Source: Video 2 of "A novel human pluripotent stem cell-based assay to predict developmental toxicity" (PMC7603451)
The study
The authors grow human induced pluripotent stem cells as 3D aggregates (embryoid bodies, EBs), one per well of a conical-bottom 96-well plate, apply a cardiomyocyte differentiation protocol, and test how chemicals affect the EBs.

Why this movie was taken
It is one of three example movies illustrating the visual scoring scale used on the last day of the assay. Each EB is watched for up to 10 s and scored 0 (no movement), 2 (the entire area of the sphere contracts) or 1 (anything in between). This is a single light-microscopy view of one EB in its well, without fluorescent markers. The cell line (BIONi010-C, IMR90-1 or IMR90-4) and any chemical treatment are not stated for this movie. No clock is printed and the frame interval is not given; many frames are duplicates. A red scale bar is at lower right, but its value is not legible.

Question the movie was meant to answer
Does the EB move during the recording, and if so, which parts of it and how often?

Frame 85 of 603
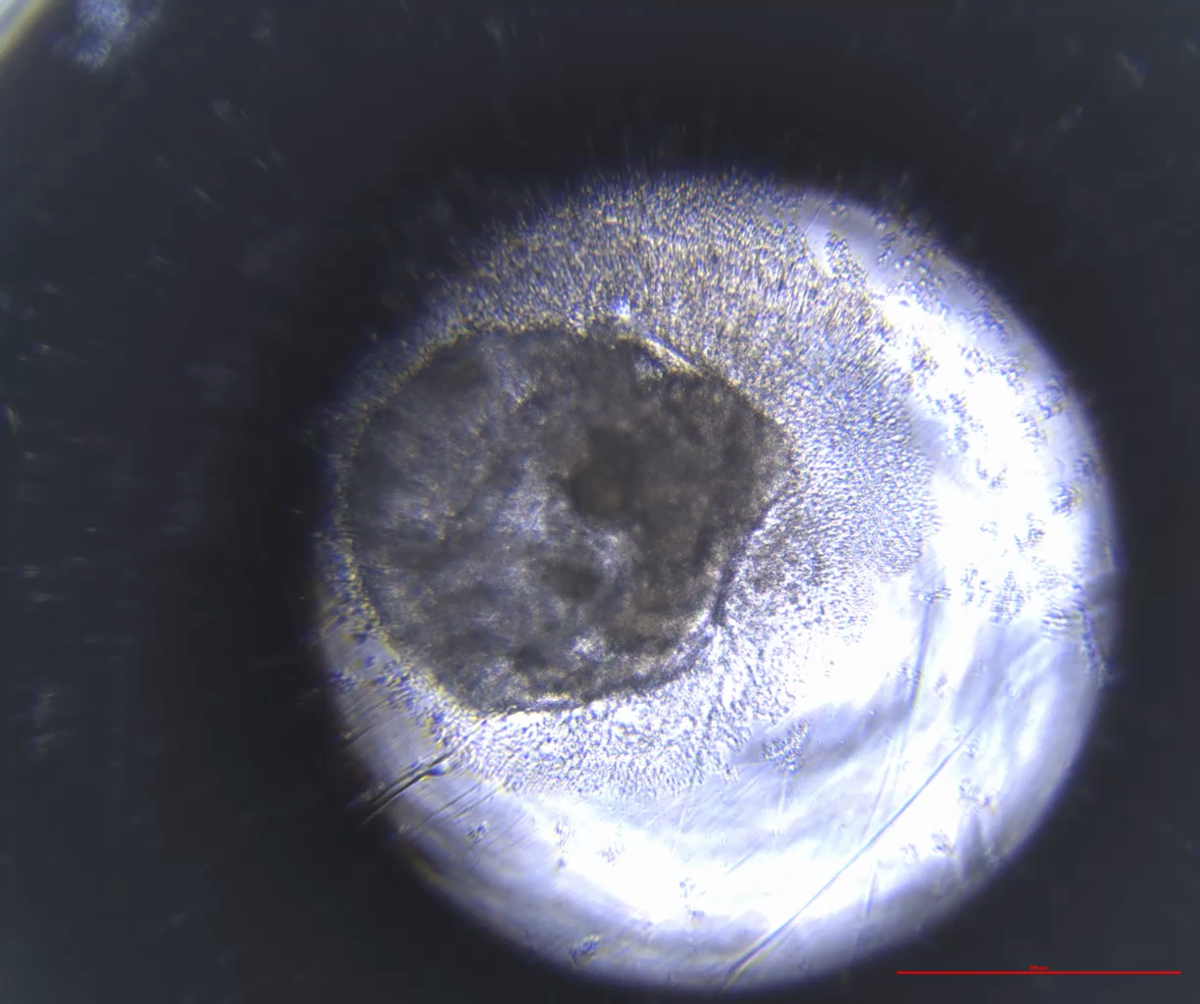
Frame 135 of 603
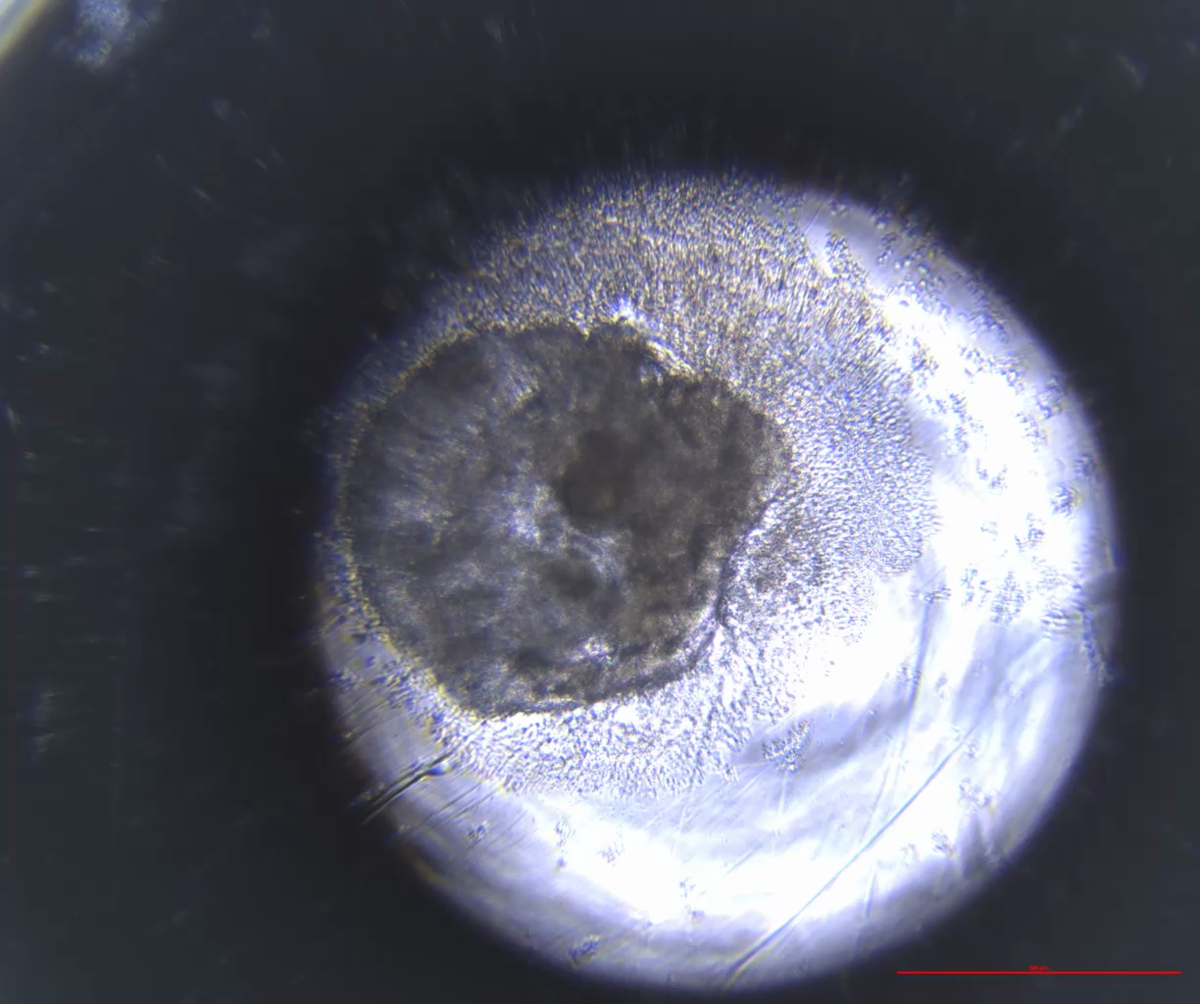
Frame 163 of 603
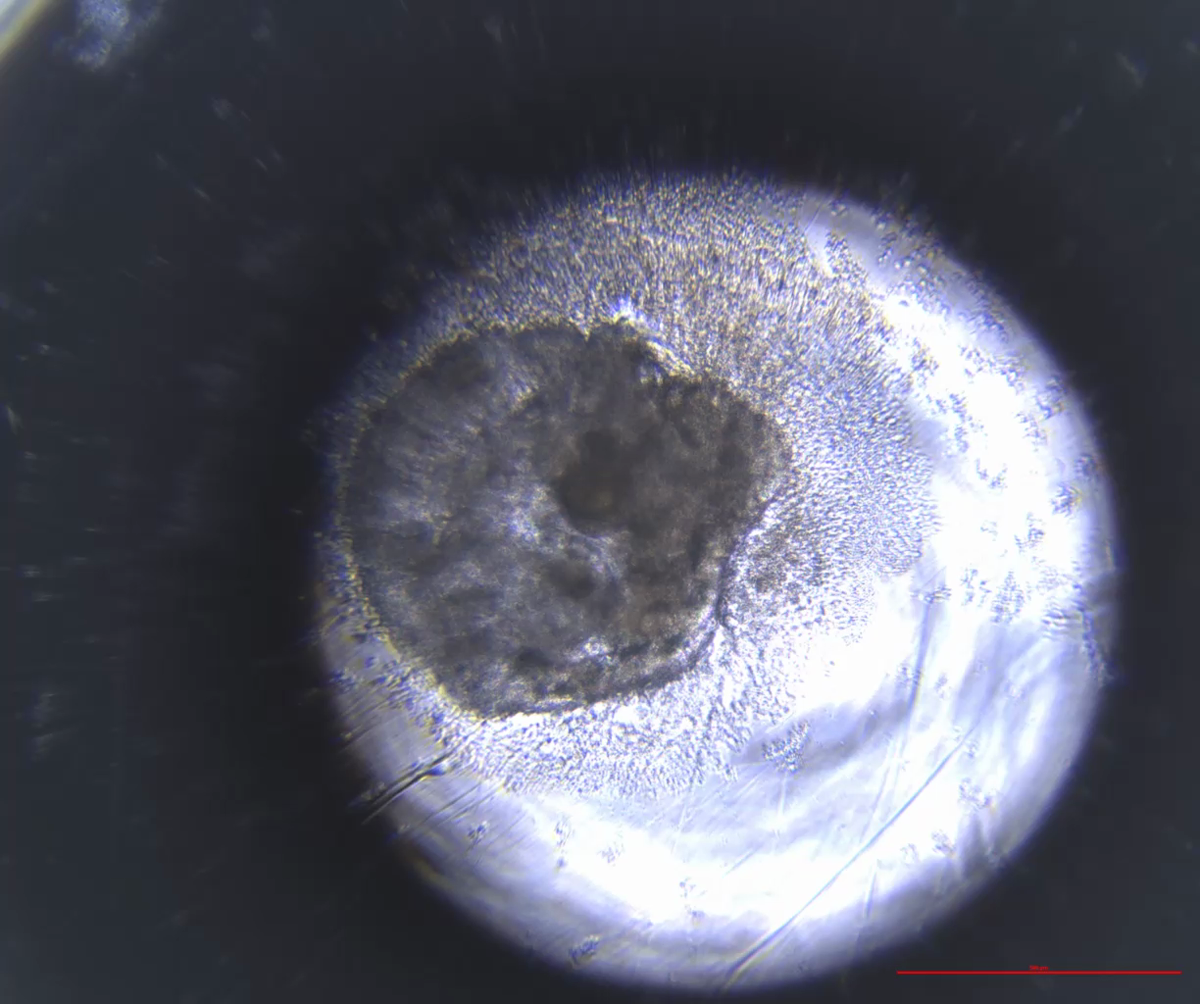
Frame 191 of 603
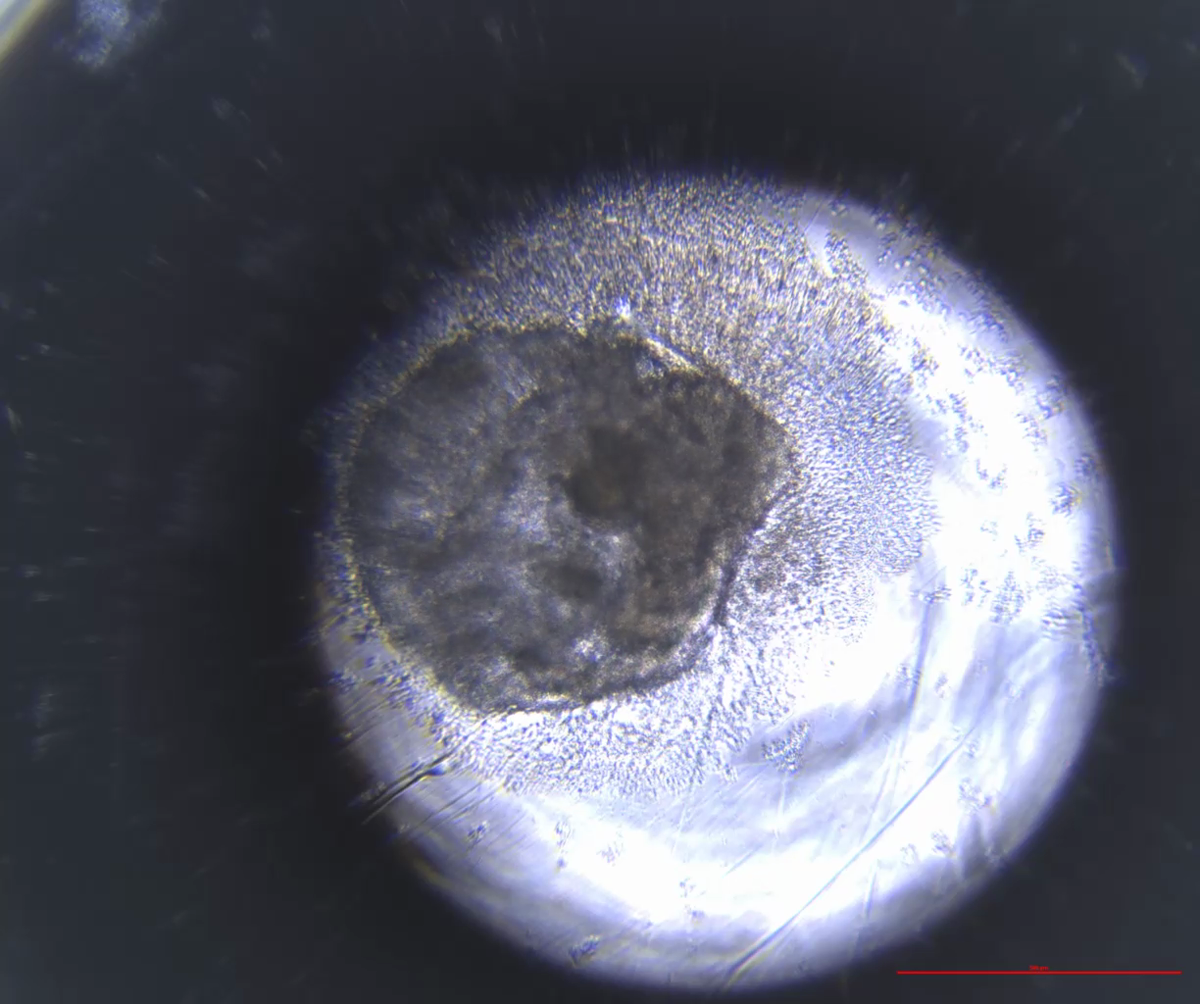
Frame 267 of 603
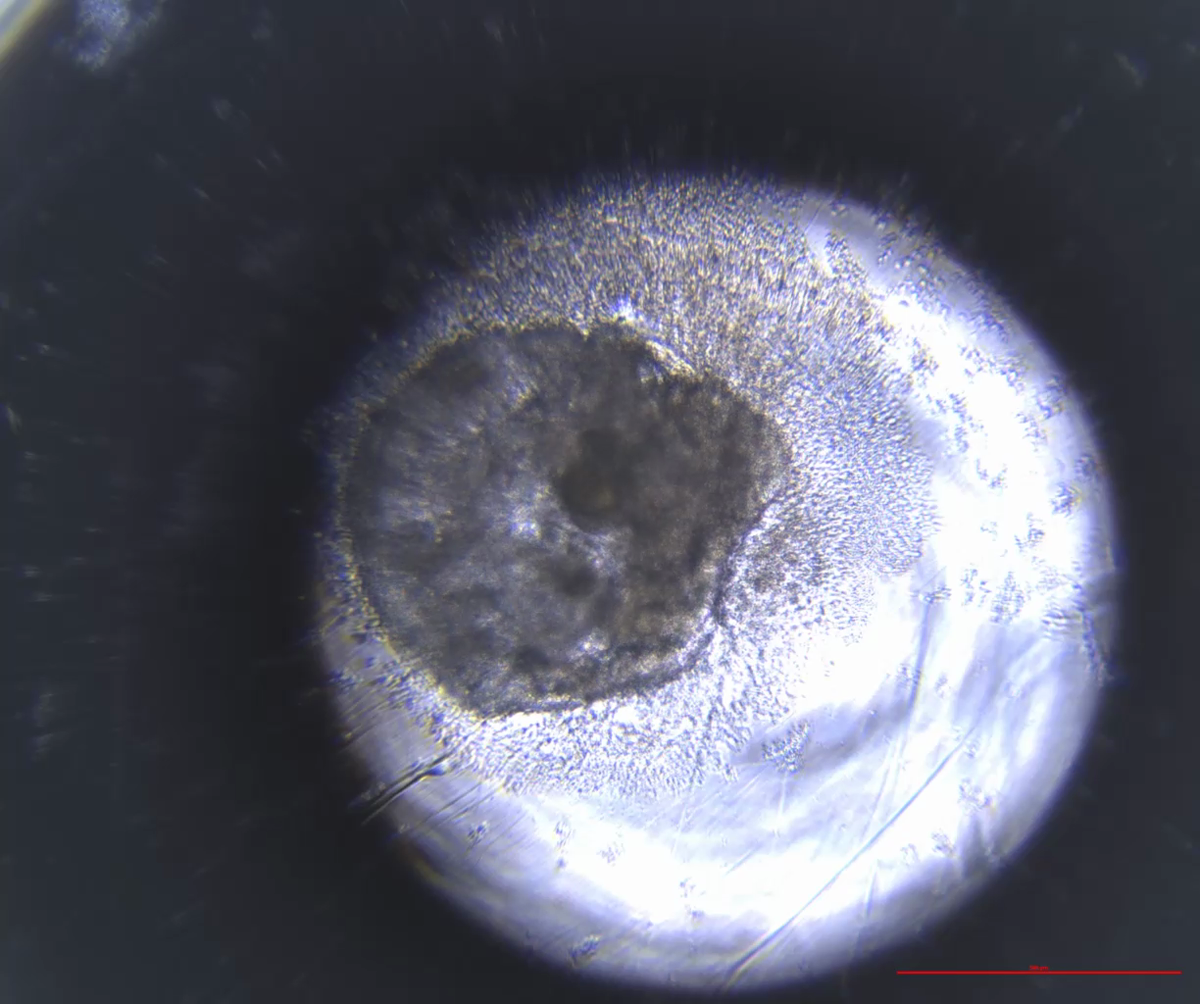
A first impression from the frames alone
Beat intervals fall into two separate groups, with nothing between. Shortening is half complete near frames 50, 82, 107, 181, 267, 336, 359, 437, 509 and 584. The intervals are therefore about 32, 25 and 23 frames, or about 69 to 86, with none between. The kymograph shows the same run of three and later pair. Two of the three early beats (third and seventh) start while the core still has about 15 to 20% of its excursion left. A noisy single pacemaker would more often give a continuous spread. Repeated early beats at a nearly fixed delay suggest triggered activity, re-entry or a second focus tied to the previous beat (inference). Only ten beats are available, duplicated frames blur onsets by a few frames, and the frame interval is unknown.

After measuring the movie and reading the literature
Two early beats contract in a different order
In one beating ball of human heart cells, three of ten beats come early, and two of those three move through the tissue in a different order from the other eight, which may mean that they start in another place.

What decides the cause, an electrical or calcium map, does not exist here; what follows is contraction only, in one embryoid body (EB).

The EB beats ten times. Six of nine intervals last 69-86 frames, three last 32, 25 and 22, and none falls between. The early beats are full-sized. Two of the three, the third and seventh beats, start while 11% and 19% of the previous contraction remains. The still background changes only at video keyframes and beat shapes overlay closely, so editing is a poor explanation. The observation stands. Two separate groups remain suggestive only: p=0.004-0.026, chosen after the fact, and one of two mixture fits prefers three groups.

If an early beat enters from another place, tissue should move in another order. In the seven beats that are not early, a band near the lower margin moves before the core. The second beat largely keeps that order. In the third and seventh, the band starts 2.1-2.6 frames late, almost identically, after the previous beat's decline is fitted out. Flow between successive images agrees. In a control, isolated beats at the same stage of relaxation move this band only 0.01-0.04 pixel per step, so leftover relaxation there does not hide an onset. The early flow fields of the third and seventh beats correlate at 0.94 with each other, but at 0.35-0.76 with the non-early beats.

Thus 2 of 10 beats share a changed order of motion. That is seen. That they arise from a second focus or re-entry is inferred, at about 50%. Several measurements caution against more. They are also the only beats begun before full relaxation, so being early and being different cannot be separated. Most patches hardly change, and one near the lower margin moves about a frame earlier rather than later. The second beat is slightly altered too, as a graded, recovery-dependent conduction change would predict. Slow conduction through unrecovered tissue, from the usual pacemaker, is the strongest rival (30%). The 'nearly fixed delay' is not supported: short intervals vary by 19%, long ones by 8%.

None of the four other movies repeats it, and only two provide intervals: one regular, one irregular with three.

The paper scores the extent of beating and mentions only a drug-induced rate rise; its five figures and supplement contain no contraction trace. Fast and slow runs in stem-cell EBs are known under aminophylline, and spheroids are reset by imposed stimuli. What is left as new is a small spontaneous example with a changed order of motion, which a timed calcium or voltage recording could settle.

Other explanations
1. Early firing of the usual pacemaker (burst or triggered activity) with slow or blocked conduction into tissue not yet recovered: about 30%. For: the change occurs only at the two shortest intervals, and beat 2 is slightly altered, as a graded effect predicts. Against: the lower-band delay is the same at 24.7 and 22.1 frames and zero at 31.9, and that band relaxes first. Relaxation is not electrical recovery, so this stays open. For beat 2 alone, early firing at the normal site is the best reading.
2. Mechanical effect: still-shortened neighbours alter how the lower band moves: about 15%. For: only beats with residual contraction (0.11, 0.19) are affected. Against: simple addition of the previous beat's decline is ruled out by the control, and the shift does not grow with the residual. A non-additive effect is not excluded.
3. The two-group gap is chance or bursting within one broad distribution: not excluded (p=0.004-0.026 post hoc, 9 intervals; raw BIC prefers three groups). It would not explain the change of order.
4. Dropped, duplicated or spliced frames: about 3%; drops during rest would be invisible and would change only long intervals.
5. Chemical effect: untestable, treatment not stated.

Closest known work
Nearest, PMC8802108 (passages opened): human stem-cell EBs under aminophylline show tachycardia-like periods followed by bradycardia-like periods, by force recording. Same: abnormal long and short intervals in an EB. Differs: drug-exposed, long recordings, no spatial order in the passages read. What is left as new: a spontaneous example in a day-7 EB (treatment unknown) in which the two closest-coupled beats share a changed order of motion.
PMC6773847 (passages opened): beat-rate variability of 40 hESC/hiPSC EBs; mean hESC CV 0.020, most Poincare plots ellipsoid with very few exceptions. Differs: older, regular EBs.
PMC12900431 (passages opened): hiPSC-cardiomyocyte spheroids reset by imposed stimuli; competing oscillators explain premature beats. Differs: not spontaneous.
PMC10915086 (opened by keyword): pacemaker EBs on electrodes; nothing matching returned.
Openings only: PMC3433449 (CPVT iPSC cells with afterdepolarisations), PMC5072719, PMC9135279 (software for pacemaker origin and its spatial instability, so shifting origin is a known topic), PMC10944425 and PMC8113199 (same group's follow-up assays).

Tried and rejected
Phase correlation failed on a library argument, and one script failed on a missing file; both were redone. A seemingly faster upstroke (about 5.0 v 5.7 frames) in beats 1, 6 and 10 followed the sampling phase and was rejected as aliasing. First regional lags ignored the previous decline and were redone, then tested with frame-to-frame flow and a relaxation control. Patch (200,210) gave unstable lags and is not used. My earlier idea that a backward pull of the core separates the two beat types is dropped: after subtraction it is also absent in beat 2. A fixed coupling delay was tested and rejected. File order may not equal video number: MOESM2 and MOESM6 look like the fast/control pair (inference), so this movie's score category is uncertain.

